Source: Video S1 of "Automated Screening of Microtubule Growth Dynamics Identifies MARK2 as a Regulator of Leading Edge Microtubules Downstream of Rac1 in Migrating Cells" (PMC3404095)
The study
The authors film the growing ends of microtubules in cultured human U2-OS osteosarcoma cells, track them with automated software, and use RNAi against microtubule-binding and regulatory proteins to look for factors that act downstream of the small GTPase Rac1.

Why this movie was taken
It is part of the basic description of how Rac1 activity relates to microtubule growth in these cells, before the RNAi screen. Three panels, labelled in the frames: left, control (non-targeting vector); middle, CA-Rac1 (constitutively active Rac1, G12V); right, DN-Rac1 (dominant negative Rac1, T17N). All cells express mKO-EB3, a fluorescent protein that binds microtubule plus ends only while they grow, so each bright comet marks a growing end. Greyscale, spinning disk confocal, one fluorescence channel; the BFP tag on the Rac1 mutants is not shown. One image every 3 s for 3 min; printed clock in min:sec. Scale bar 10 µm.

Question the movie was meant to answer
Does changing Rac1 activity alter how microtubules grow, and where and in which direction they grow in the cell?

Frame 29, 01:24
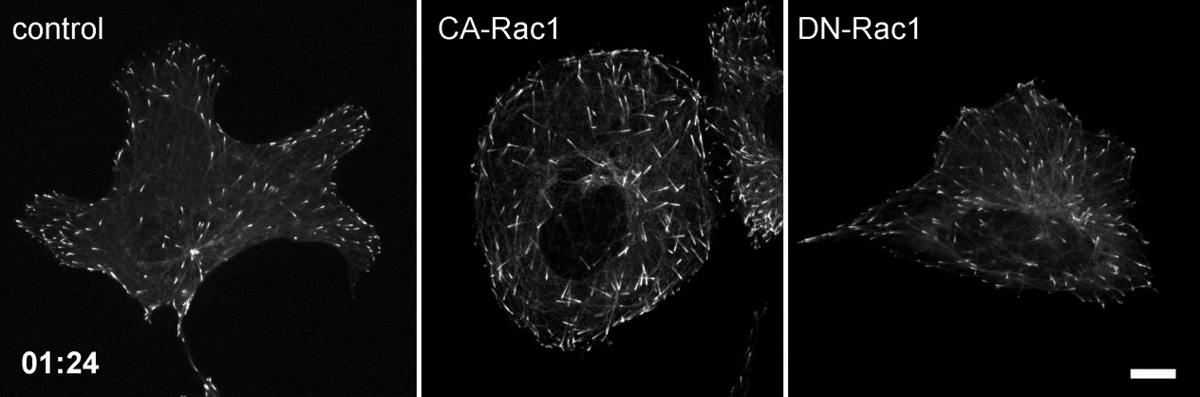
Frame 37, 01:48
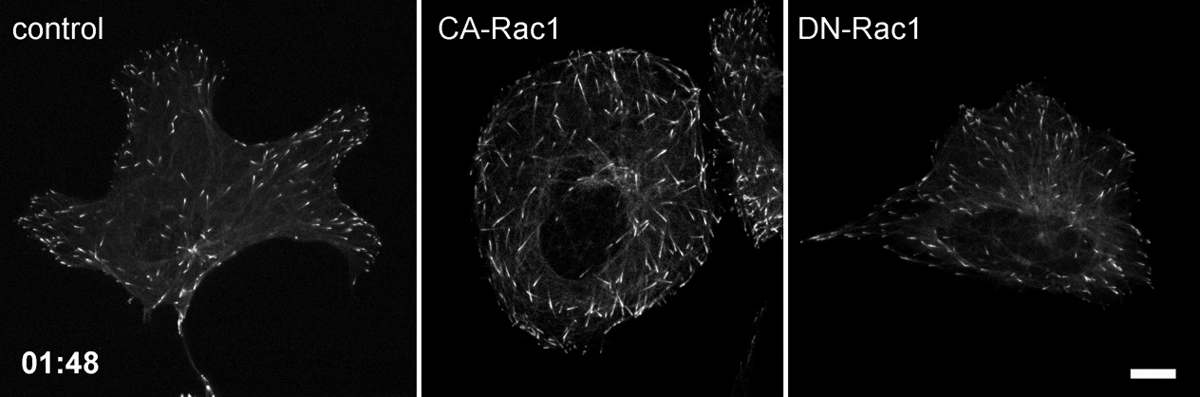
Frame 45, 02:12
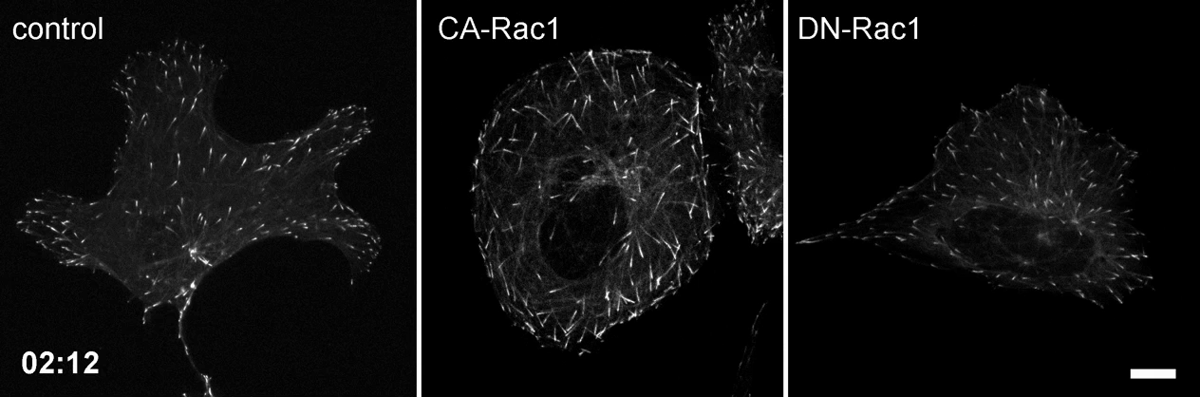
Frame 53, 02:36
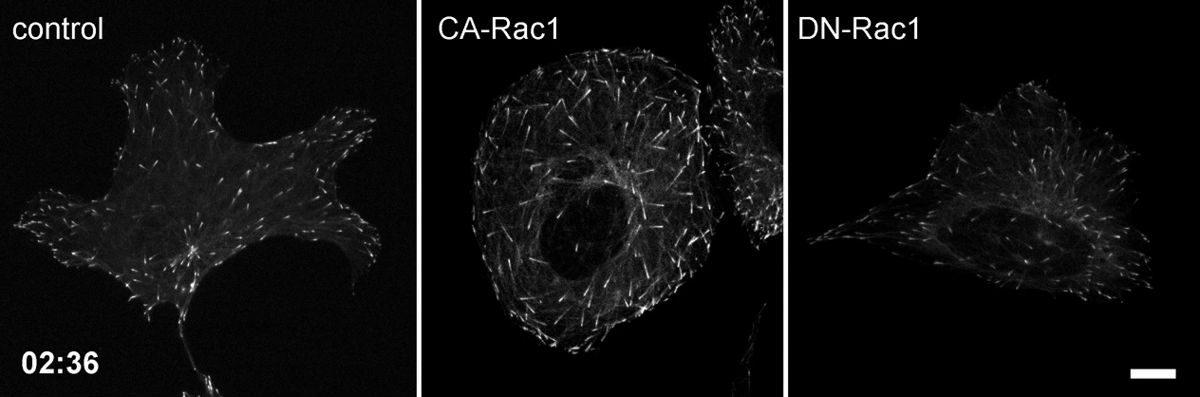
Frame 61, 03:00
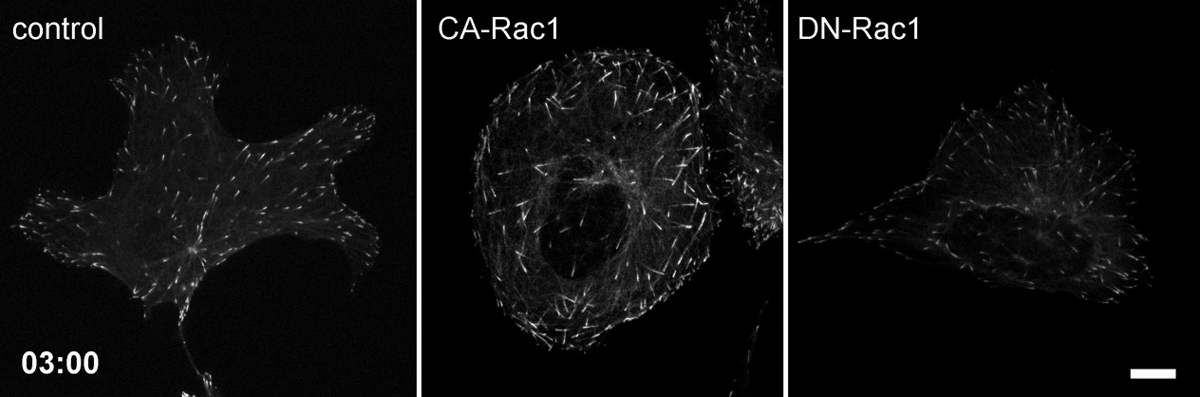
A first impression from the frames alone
Ends at the tail tip are lost together and the same line is then refilled. The outermost comets vanish almost together at about 02:27-02:30, leaving the foremost growing end 3-4 µm closer to the body. New comets advance along the same line and regain the former limit by about 02:48. Inference: near-simultaneous catastrophe or pause at a shared mechanical barrier or after a local signal, with the tail membrane itself staying put. Coordinated loss is unexpected if ends switch independently.

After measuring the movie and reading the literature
Cell tail tip briefly empties of growing microtubules
In one thin cell tail the last few growing microtubule ends disappeared one after another over about nine seconds, during a gap in the supply of new ends, and the tip refilled when the next ends arrived; whether the losses were linked to each other cannot be told from this movie.

The tail of the DN-Rac1 cell carries a stream of growing microtubule ends toward its tip, and at about 02:24 the tip empties. The foremost EB3 signal retreats about 3.5 µm between frames 48 and 52 and is back by frame 59; bleach-corrected signal in the last 4 µm falls to the lowest value of the movie. Drift, repeated frames and bleaching do not explain it. This is one full event in one cell.

What could not be tested comes first. Nothing in this tail shows the membrane, so its staying put is unsupported, and EB3 alone cannot separate shortening, pausing or recoil. Whether the losses were linked also stays open. They were staggered, about three ends in frame 48, two in 49, one in 50 and a trace in 51. With measured dwell times, independent ends leave the tip empty at this moment in 22-23% of simulations, but in only 2% if dwell is 1.5 times longer, which tracking breaks could hide. A model fitted before the event predicts a milder dip than seen. Chance is thus plausible, not established.

The ordinary contributor is supply. Upstream signal was at its minimum at frames 43-44, and the tip minimum followed at comet speed; both dips in this tail follow upstream lows. No tracked end entered the last stretch from frame 48 to 51. But the correlation is only suggestive when lags are not preselected (p=0.087 and 0.107; 0.215 further upstream), and across four tips it is clear in one, weak in one, absent or at the wrong lag in two. So supply is an explanation for this tail, not a rule.

Emptying itself is not special to inhibited Rac1. The one control spike measured empties and refills repeatedly, without a clear upstream gap. Of two corners of the MARK2-RNAi cell in Video S2, one shows a weaker version. In the control spike the cytosol edge draws in about 1.4 µm and returns, so modest recoil can accompany emptying; in the S2 corner the edge stayed still.

The paper's passages read and Figures 1, 4 and 5 pool growth speed, lifetime and direction and do not describe such events. Barrier-advanced catastrophe, collective catastrophe and microtubule loss in retracting processes are already described. The most likely reading is a supply gap plus short-lived ends at the edge of a thin process (55%), then recoil (22%), then true coordination (15%). Tubulin and membrane imaging in many tails would decide.

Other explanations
1. Tip recoil: the tail tip shortens and re-extends, carrying or loading the ends (as main cause ~22%). For: inward-moving front, near-zero lattice signal behind the isolated dot in f50, splayed refilling ends; in the control spike the visible cytosol edge moves from 327 to 321 (~1.4 µm) at f35-38 and back to 326 by f45 as comets empty and refill. Against: not observable in the DN-Rac1 tail; in the spike cytosol remains beyond the comets and moves much less than the comet front; at S2 tip B the edge did not move at f45-48 (354) while comets receded.
2. Coordinated catastrophe from shared load or a local signal (~15%). For: deeper loss than the traffic model; chance is unlikely if dwell is longer than measured; emptying in the control spike without an upstream gap. Against: losses spread over about 9 s and few ends; no direct evidence of a signal or load.
3. Tip lifts out of focus (~6%). For: lattice signal dims too. Against: sharp new ends at x=810 in f52 and unaffected neighbours.
4. Drift, bleaching, compression, repeated frames (~2%): checked; clipping and codec residue hide faint signal.

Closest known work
Nearest opened: PMC7265309 (passages). In migrating dendritic cells microtubules shrink more often at the trailing edge, and local depolymerisation promotes retraction. Same: loss of ends in a rear or narrow process, EB3 imaging. Different: sustained retraction through RhoA. Left as new: only a ~20-s emptying and refill of one U2-OS tail.
PMC6035287 (passages): cites that compression against a barrier advances catastrophe, and that CLASPs suppress it. Same: barrier idea. Different: single microtubules in vitro.
PMC4273989 (passages): theory of collective catastrophes of filaments under a shared force, citing Laan et al. 2008 (not opened). Same: the proposed mechanism. Different: not in cells.
PMC5079405 (passages): review of force-generating microtubules and bundles; background.
Not opened, listing only: PMC4962100 (plus-end dynamics differ by cell type and region), PMC4805541 (actin waves widen neurite shafts and increase polymerisation), PMC6056669 (no polymerisation parameter tracked growth-cone extension versus retraction).
No paper found in 9 searches reports this exact event.

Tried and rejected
Fronts starting at x=785 caught the white divider; redone from x=793. First montage and first view were cropped on black background. Constant grey pixels of value 1 near the old tip in f51-55 may be codec residue; not used as membrane. Front tracking of the control right-hand lobe was unstable; not used. The simulation's 23% and 76% were first taken as showing that chance suffices; the dwell-sensitivity test shows this is fragile, so that claim is withdrawn. The claim that upstream gaps generally empty tips was tested on three other tips and rejected as a general rule.
Tests that could not be run: membrane position, tubulin length and focus in this tail (one channel, one plane); many DN-Rac1 tails (one cell shown); direct measure of dwell in crowded frames.

